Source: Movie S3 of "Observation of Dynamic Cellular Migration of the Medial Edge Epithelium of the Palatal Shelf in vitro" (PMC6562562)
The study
The authors dissect single, unpaired palatal shelves from E14.0 mouse embryos, culture them without the opposing shelf, and film the medial edge epithelium (MEE), the surface layer that would meet the other shelf during palatal fusion. They also test the role of Rho/ROCK signalling.

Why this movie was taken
It is the drug-treated case, with the ROCK inhibitor Y27632 (50 µM) in the medium. The shelf is from a K14-GFP mouse, so epithelial cells are green; mesenchyme carries no label and appears dark. Single panel, view of the medial edge, widefield fluorescence with Z-stacks, one time point every 10 min for 8 h; clock in h:min, 0:00 to 8:00. How clock zero relates to the start of culture is not stated. Scale bar 50 µm. The frames carry no treatment label; the treatment is taken from the caption and file number. An untreated movie has the same scale and duration. The bright band at the right is not identified.

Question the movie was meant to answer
How do the GFP-labelled epithelial cells and the GFP-free areas behave over 8 h when ROCK is inhibited?

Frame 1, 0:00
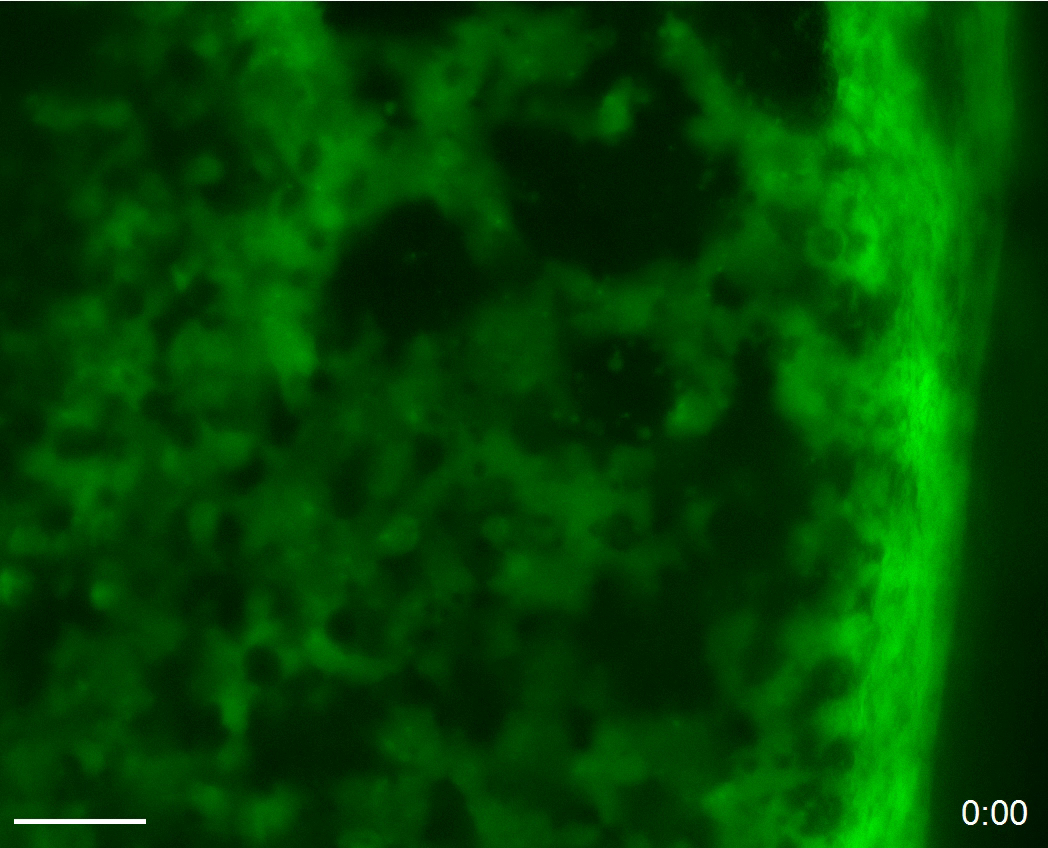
The medial edge epithelium is a thin sheet over the palatal shelf's mesenchyme, with basal cells that express K14 and, in normal development, flat periderm cells above them. When two shelves meet, their epithelia adhere into a midline seam, which is then cleared so the mesenchyme becomes continuous. Other work implicates cell migration, extrusion and death in that clearance. In earlier cultures of single shelves the same epithelium disappeared and exposed mesenchyme without any contact (PMC7566916), so gaps that open and widen are the expected behaviour here, not wounds that should heal. ROCK normally promotes myosin II activity and thus cortical tension; with Y27632 present, the movie probes whether cells can still clear the edge when that contractility is weakened.

The epithelium is already discontinuous at clock zero: K14-GFP cells form an irregular network of clusters and bridges around GFP-free areas, the largest roughly 50–90 µm across. These are probably places where mesenchyme is exposed, though weakly labelled or out-of-focus epithelium could also look dark. Only a faint link separates the two largest. Small GFP-positive specks inside some gaps may be cell fragments. The dense, lengthwise-streaked band is probably epithelium seen obliquely where the surface curves away, since a similar band follows the rim of the untreated shelves. An untreated shelf filmed the same way also starts as a mosaic with dark areas, so these first gaps are not evidence of ROCK inhibition.

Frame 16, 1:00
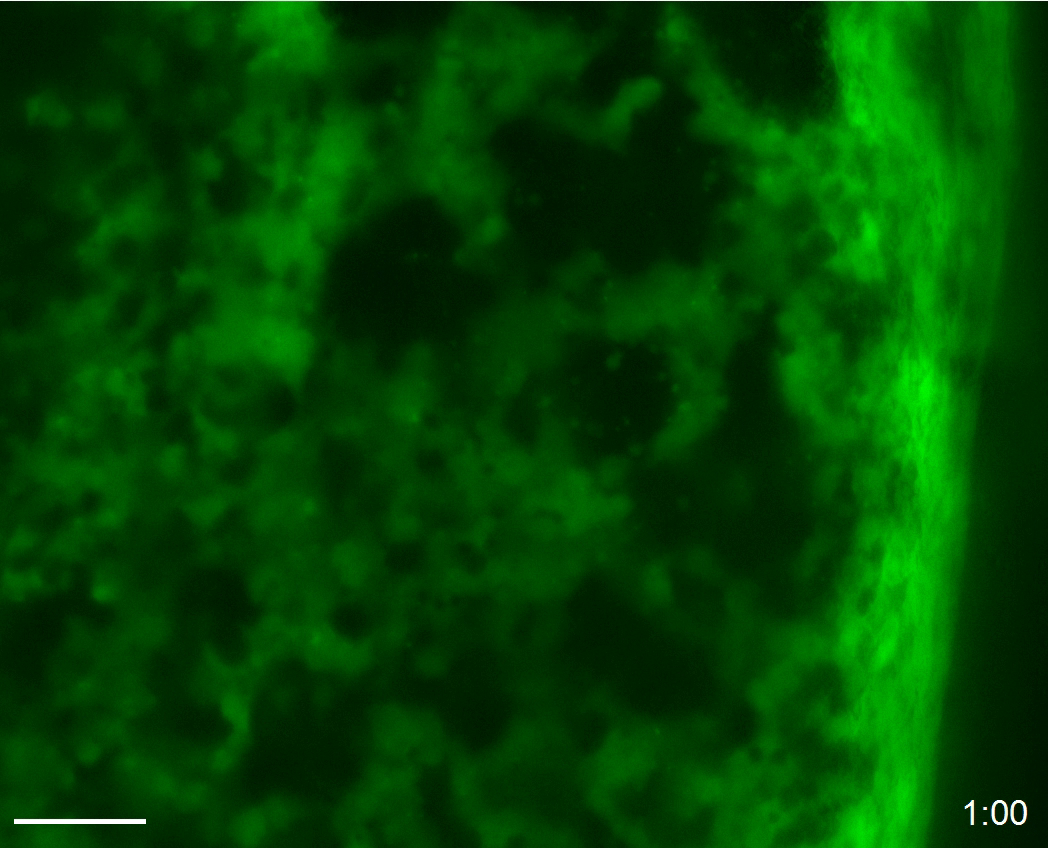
The epithelial cells remain motile with ROCK inhibited, reshaping the edges of the sheet while its largest gaps stay open and in place. A compact GFP-positive cluster projecting into one large gap draws out over the hour into a slender, oblique strand, its tip advancing roughly 10 µm. At the speckled gap, the bright cells on the margin spread into a thinner arc and the opening becomes slightly larger and clearer. The specks inside it barely move, so this is local cell rearrangement rather than drift of the whole shelf. Between the two largest gaps, the arm of epithelium shrinks to a small knob and leaves only its faint link. Farther from the streaked band, a smaller GFP-poor area also becomes more distinct, though a change in focus could contribute.

In cultured keratinocytes, Y-27632 removes stress fibres and mature focal adhesions and abolishes cell retraction, leaving larger, more spread cells with protrusions (PMC6934852). That could explain the elongation here. The open gaps themselves need no drug effect, because an untreated shelf also keeps its gaps open over this hour. Cells here shift a median of about 3 µm in the hour, close to that shelf, so any slowing is small so far. The streaked band keeps its position and lengthwise texture.

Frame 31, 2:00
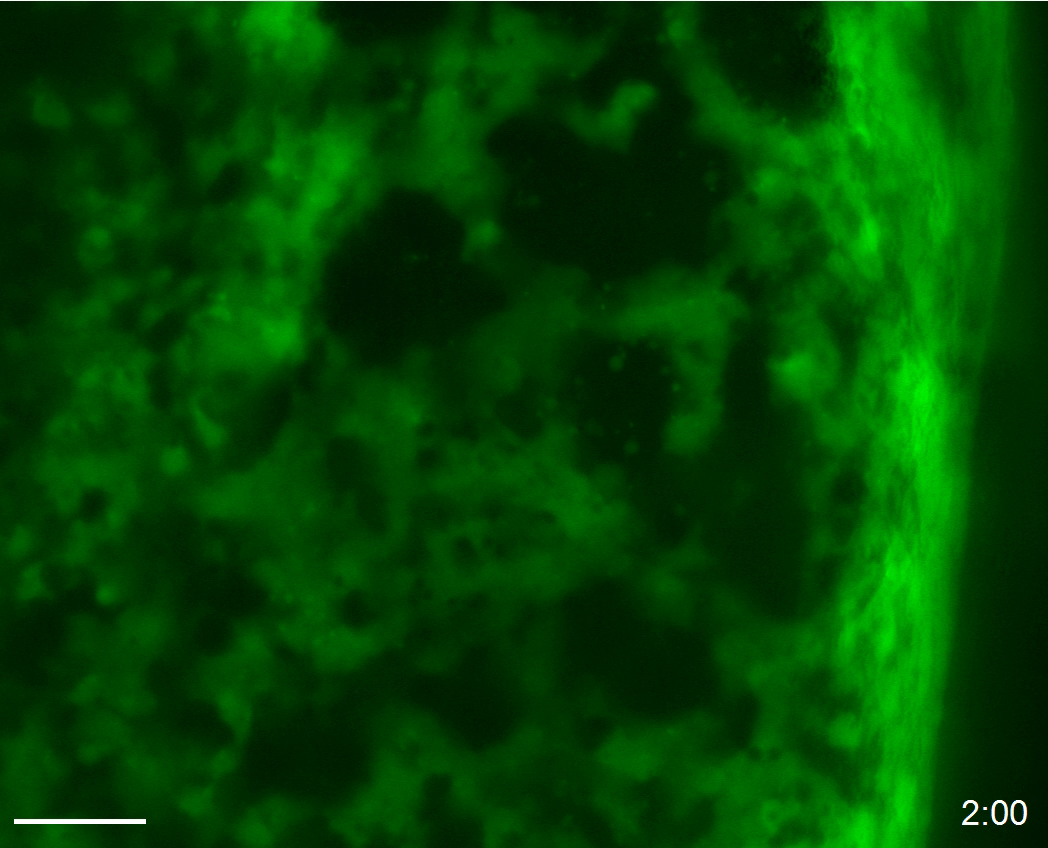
The epithelial cells keep regrouping into denser clusters and narrower bridges, and the gaps enlarge slightly. Beside the speckled gap, the curved margin straightens into an angular, blunt-ended arm, mostly between 1:20 and 1:40. Its free end swings roughly 10 µm away from the gap, leaving a wider opening toward the neighbouring GFP-poor area. The specks stay nearly in place, so the cells have moved over a stationary background. Nearer the streaked band, a diffuse patch gathers into a compact, brighter cluster, more likely cells rounding or piling up than new K14-GFP expression. The two largest gaps stay separated only by a faint link, and they do not join. The slender strand kinks and its tip stops advancing, so its earlier extension was not sustained invasion of the gap.

Cohesion between cells, together with contractility that is incompletely blocked or ROCK-independent, could drive this clustering. Protrusive crawling could contribute too. Rearrangement clearly continues with the inhibitor present, but it is modest: cells shift a median of just under 2 µm in the hour, about half of what an untreated shelf shows at the same clock time. One shelf of each kind cannot settle whether the drug is the cause.

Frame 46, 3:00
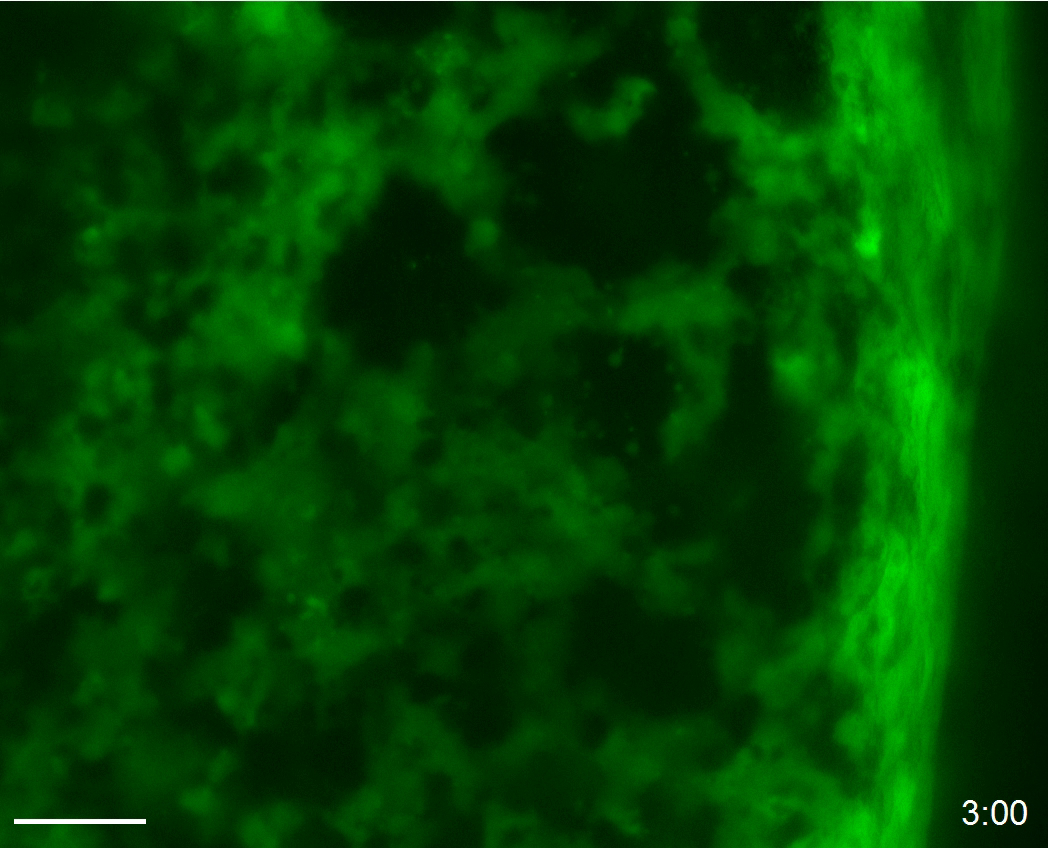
The epithelial cells continue to condense locally, and the network becomes more porous while the large gaps stay open. Along the inner edge of the streaked band, an elongated K14-GFP patch gradually shortens into a compact, brighter spot over the hour, almost without moving. Cells there are probably rounding, stacking or beginning to extrude. A dying cell could look similar, but no fragmentation is visible there. Around it, the epithelium opens into a lacework of thin bridges and small holes.

The angular arm beside the speckled gap holds its position, but its blunt end narrows to a taper, mainly after 2:40. Many edges sharpen in that same period, so a focus change may exaggerate both the thinning and the holes. Fine bright specks also become visible in two areas away from the band, perhaps blebs or cell debris.

The slender strand remains kinked without crossing its gap. With ROCK inhibited, cells thus still change shape, but they shift a median of under 2 µm in the hour and the sheet does not draw back as a unit from its gaps. In an untreated shelf at the same clock time, cells move roughly two to three times as far, and the epithelium beside the gap begins to pull apart.

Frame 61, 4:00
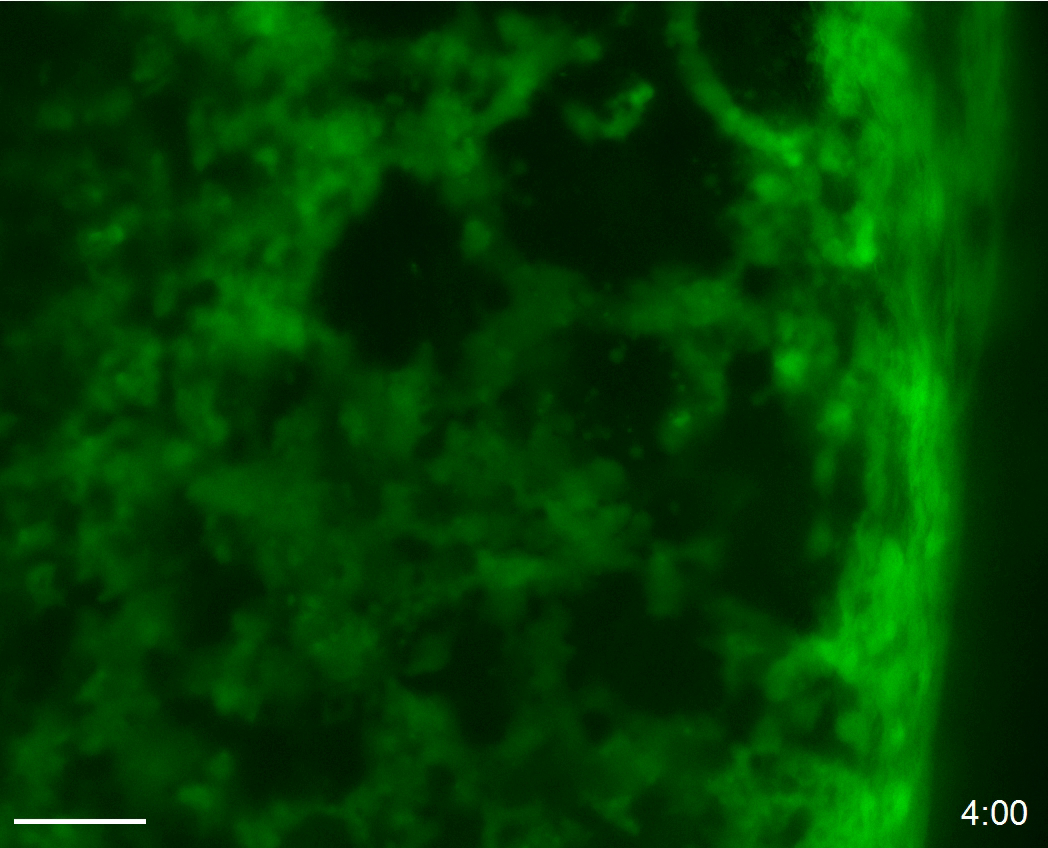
The epithelial cells keep rearranging with ROCK inhibited, and condensation proves reversible. The compact K14-GFP spot beside the streaked band stays rounded until about 3:20, lengthens along the band by 3:40, then takes on a hooked shape bordering a new hole roughly 15 µm wide. This makes the extrusion or death suggested at 3:00 less likely; transient rounding or piling up followed by respreading fits better.

Nearby, a broad, ragged bridge narrows into a smooth, curved strand around a GFP-poor area, mostly after 3:20. Such a bowed edge suggests that cell–cell adhesion and residual or ROCK-independent tension still shape the margin, although cell elongation alone could do this and tension was not measured. The arm beside the speckled gap becomes lumpier, with a bright spot near its tip, perhaps as cells begin to separate.

Between the two largest gaps the link grows stronger: a pale, smooth patch, probably flattened epithelium, reaches up to the knob at its other end. Spreading can therefore reinforce a thin bridge even with the inhibitor present. The largest gaps keep nearly the same width, so local remodelling, not retreat of the sheet, accounts for the change so far.

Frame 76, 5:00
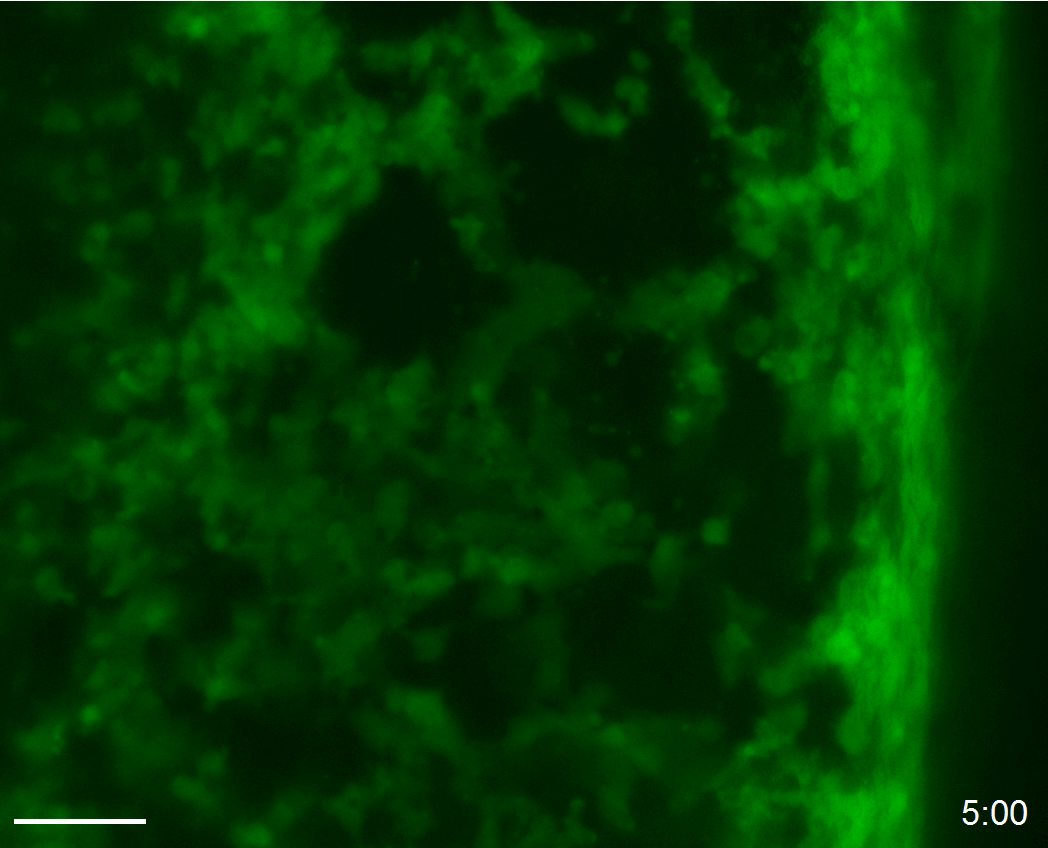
The epithelial cells are exchanging connections beside the streaked band: one bridge breaks down as another forms, and a small hole partly fills. The smooth, curved strand becomes lumpy by 4:30, kinks by 4:40, and is thin and nearly separated from its neighbours by 5:00. The bowed shape, which I linked to tension at 4:00, was therefore short-lived. Meanwhile, the hooked K14-GFP spot dims and disperses, mainly after 4:30, as cells form a transverse bridge to the band and narrow the adjacent hole. Brightness moving from one compact spot into a broader patch supports respreading over death.

The arm beside the speckled gap draws apart from its bridge into a rounded clump, and the slender strand's tip becomes beaded. Cells are probably rounding up as their contacts weaken, though sharper focus at 5:00 may exaggerate the separation. Cells also move more, a median of about 2 µm in the hour, yet the two largest gaps keep their size within a few micrometres. In an untreated shelf at this clock time cells likewise round into beads, but the epithelium on the rim side travels more than 10 µm in the hour and a bare lane opens. With ROCK inhibited, the rounding appears without that directed retreat.

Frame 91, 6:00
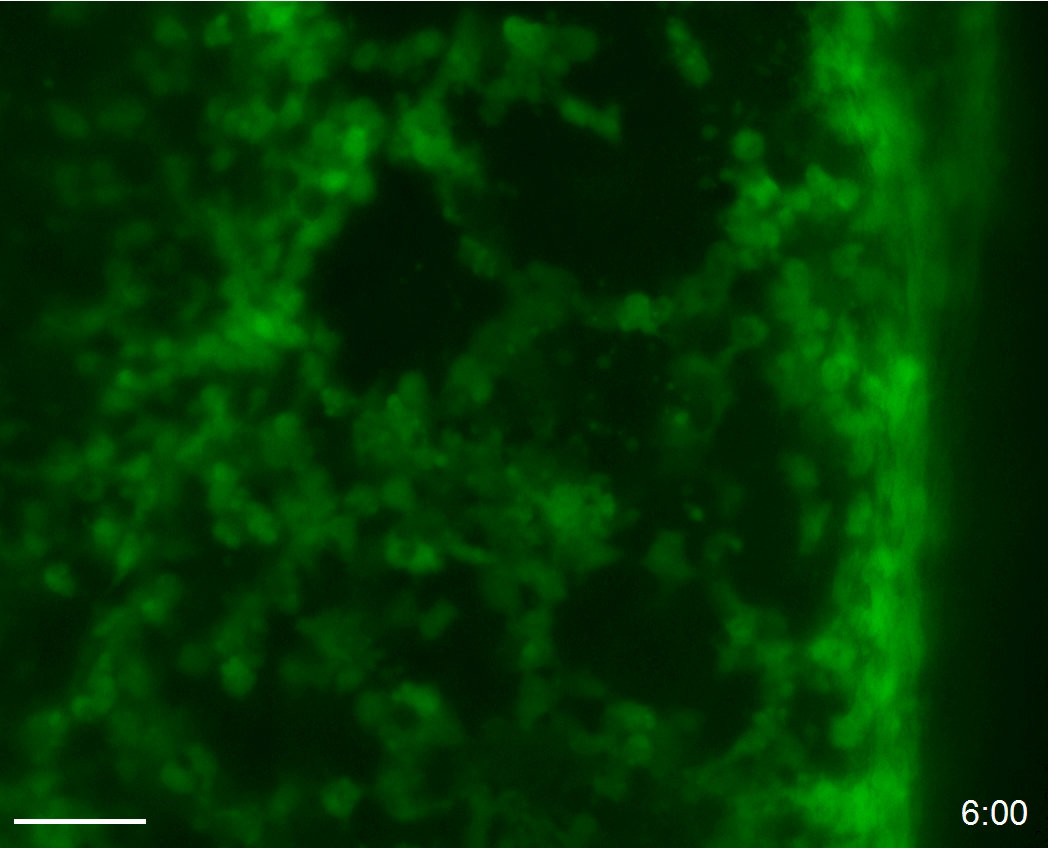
The epithelial cells are losing cohesion in places with ROCK inhibited, and sheet margins are resolving into rounded cells and short chains. The transverse bridge beside the streaked band pulls free by 5:40, so that connection was short-lived. Above it, the smooth strand that had nearly separated by 5:00 breaks into discrete pieces, leaving one round cell at the gap margin. The slender strand's beaded tip rounds into a ball that is detached by 5:40 and gone between 5:50 and 6:00, as expected if that cell came loose from the surface; the rest of the strand is a short rod.

Adhesion is not lost everywhere. Below the largest gap, a broad patch joins the neighbouring cluster by 5:20, then narrows into a thin chain with a rounded cell in it. Nearby, a ring-shaped cell acquires a fine tether by 5:50, perhaps the poorly retracted tail typical of ROCK-inhibited cells. Cells of an untreated shelf also round into beads and clusters at this clock time, so the rounding is probably part of the epithelium's own clearance rather than a response to the drug. There, however, they ride with margins that withdraw toward both sides. Here cells shift a median of about 4 µm in the hour and the large gaps hardly widen. Sharper focus exaggerates the granularity, but the breaks persist across frames.

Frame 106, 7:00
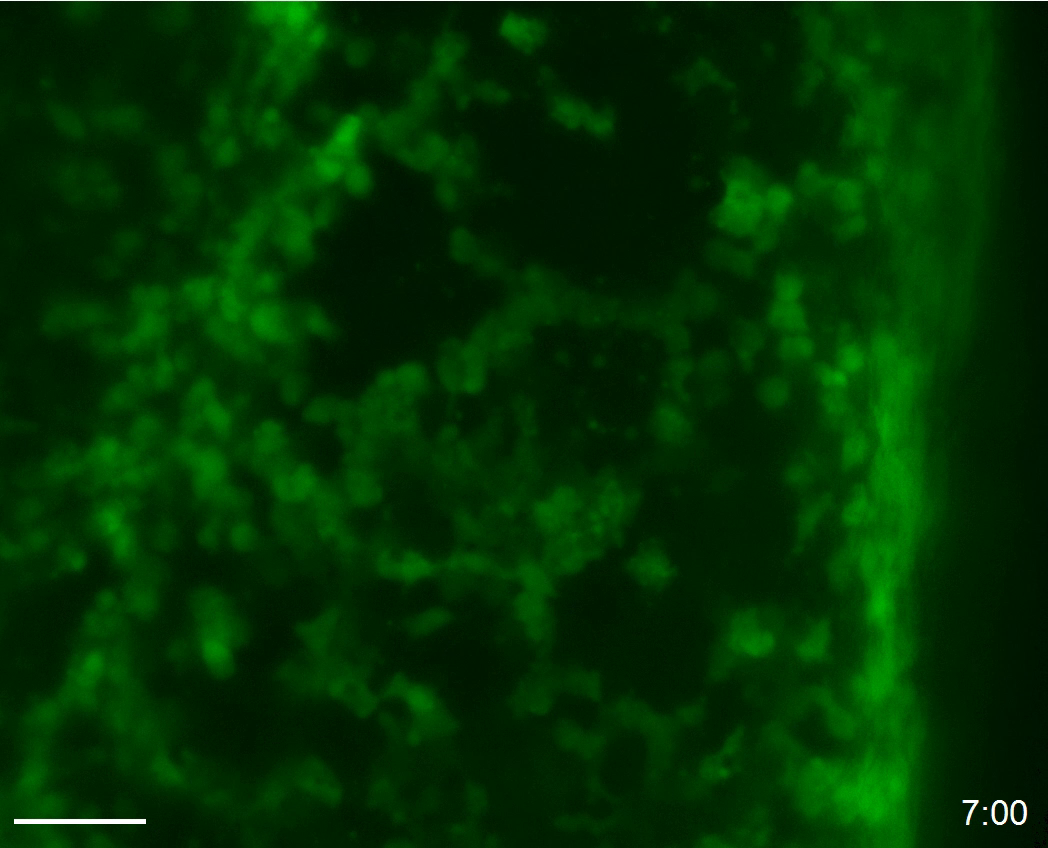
With ROCK inhibited, the epithelium goes on fragmenting, and the breakup now reaches its denser part, away from the streaked band. There, a cleft cuts into the sheet from the margin of the second large gap, clear by 6:30. By 7:00 a cell stretched across its mouth has partly closed it off, while the neighbouring patch thins into a loop of rounded cells. Near the band, an arm between two gaps breaks by 6:20, leaving isolated clumps so the gaps merge. The link between the two largest gaps, which spreading cells had reinforced earlier, frays to a thin thread by 7:00. Overall the GFP-free share of the field rises by about a fifth in the hour.

Cells separate and regroup at once: beside the largest gap, ragged cells draw into a compact cluster and lose their link to the bridge below. The rounded cell in that bridge is gone by 6:20, but the bridge persists, perhaps because the cell flattened. In paired shelves, breaks that enlarge and coalesce into trails and islands are also how the seam normally clears (PMC9188751), so fragmentation alone is not the abnormal feature. What is lacking here is one continuous cleared lane: an untreated shelf has one by this time, while these gaps are still largely separate.

One end of the streaked band dims and looks broader, possibly thinning epithelium, though a focus or tilt change is equally likely.

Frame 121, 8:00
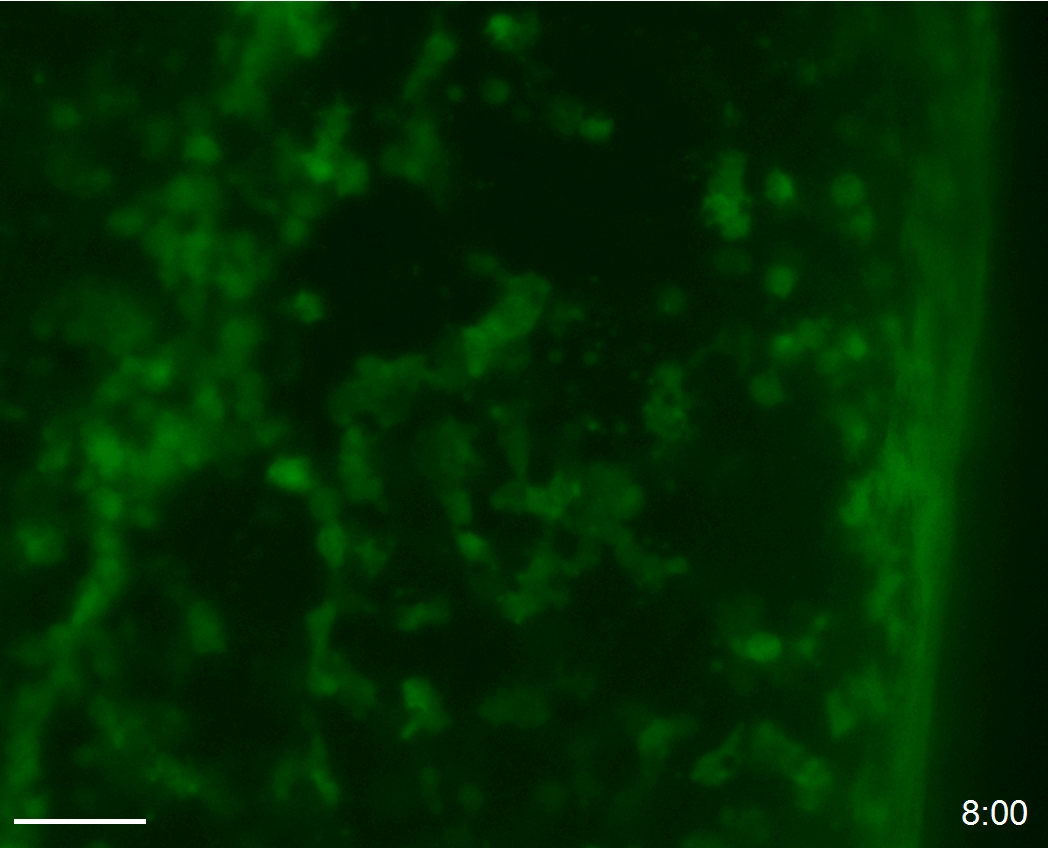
The epithelium keeps breaking into islands with ROCK inhibited, and its gaps now join. The link between the two largest gaps parts between 7:00 and 7:20, and the merged opening reaches roughly 130–150 µm. The cell stretched across the cleft at 7:00 pulls back within 10–20 minutes, so that closure was short-lived. By 7:40 the cleft separates the dense sheet from the central island. A cell at the tip of a projection from the dense sheet loses its link by 7:20 and stays almost in place as the margin recedes, suggesting that it remained attached to the substrate while its cell–cell contacts gave way. The bridge between the largest gap and the speckled gap also fails by 7:30, its remaining part shortening into a thicker clump. The nearby specks creep only 3–4 µm, so drift does not explain this. Beside the band, a chain resolves into single round cells.

Elsewhere, dense-sheet cells condense along a smoother edge, consistent with surviving adhesion and residual tension, and draw 4–5 µm away from the band in the hour. The streaked band dims and broadens further, possibly from tilt or focus.

Over 8 h the mesenchyme is exposed, but patchily. An untreated shelf ends with one continuous bare lane about twice as large, its epithelium mostly gathered on both sides; here islands are left scattered across the cleared zone. That fits weaker directed migration under ROCK inhibition, though it rests on one shelf of each kind.

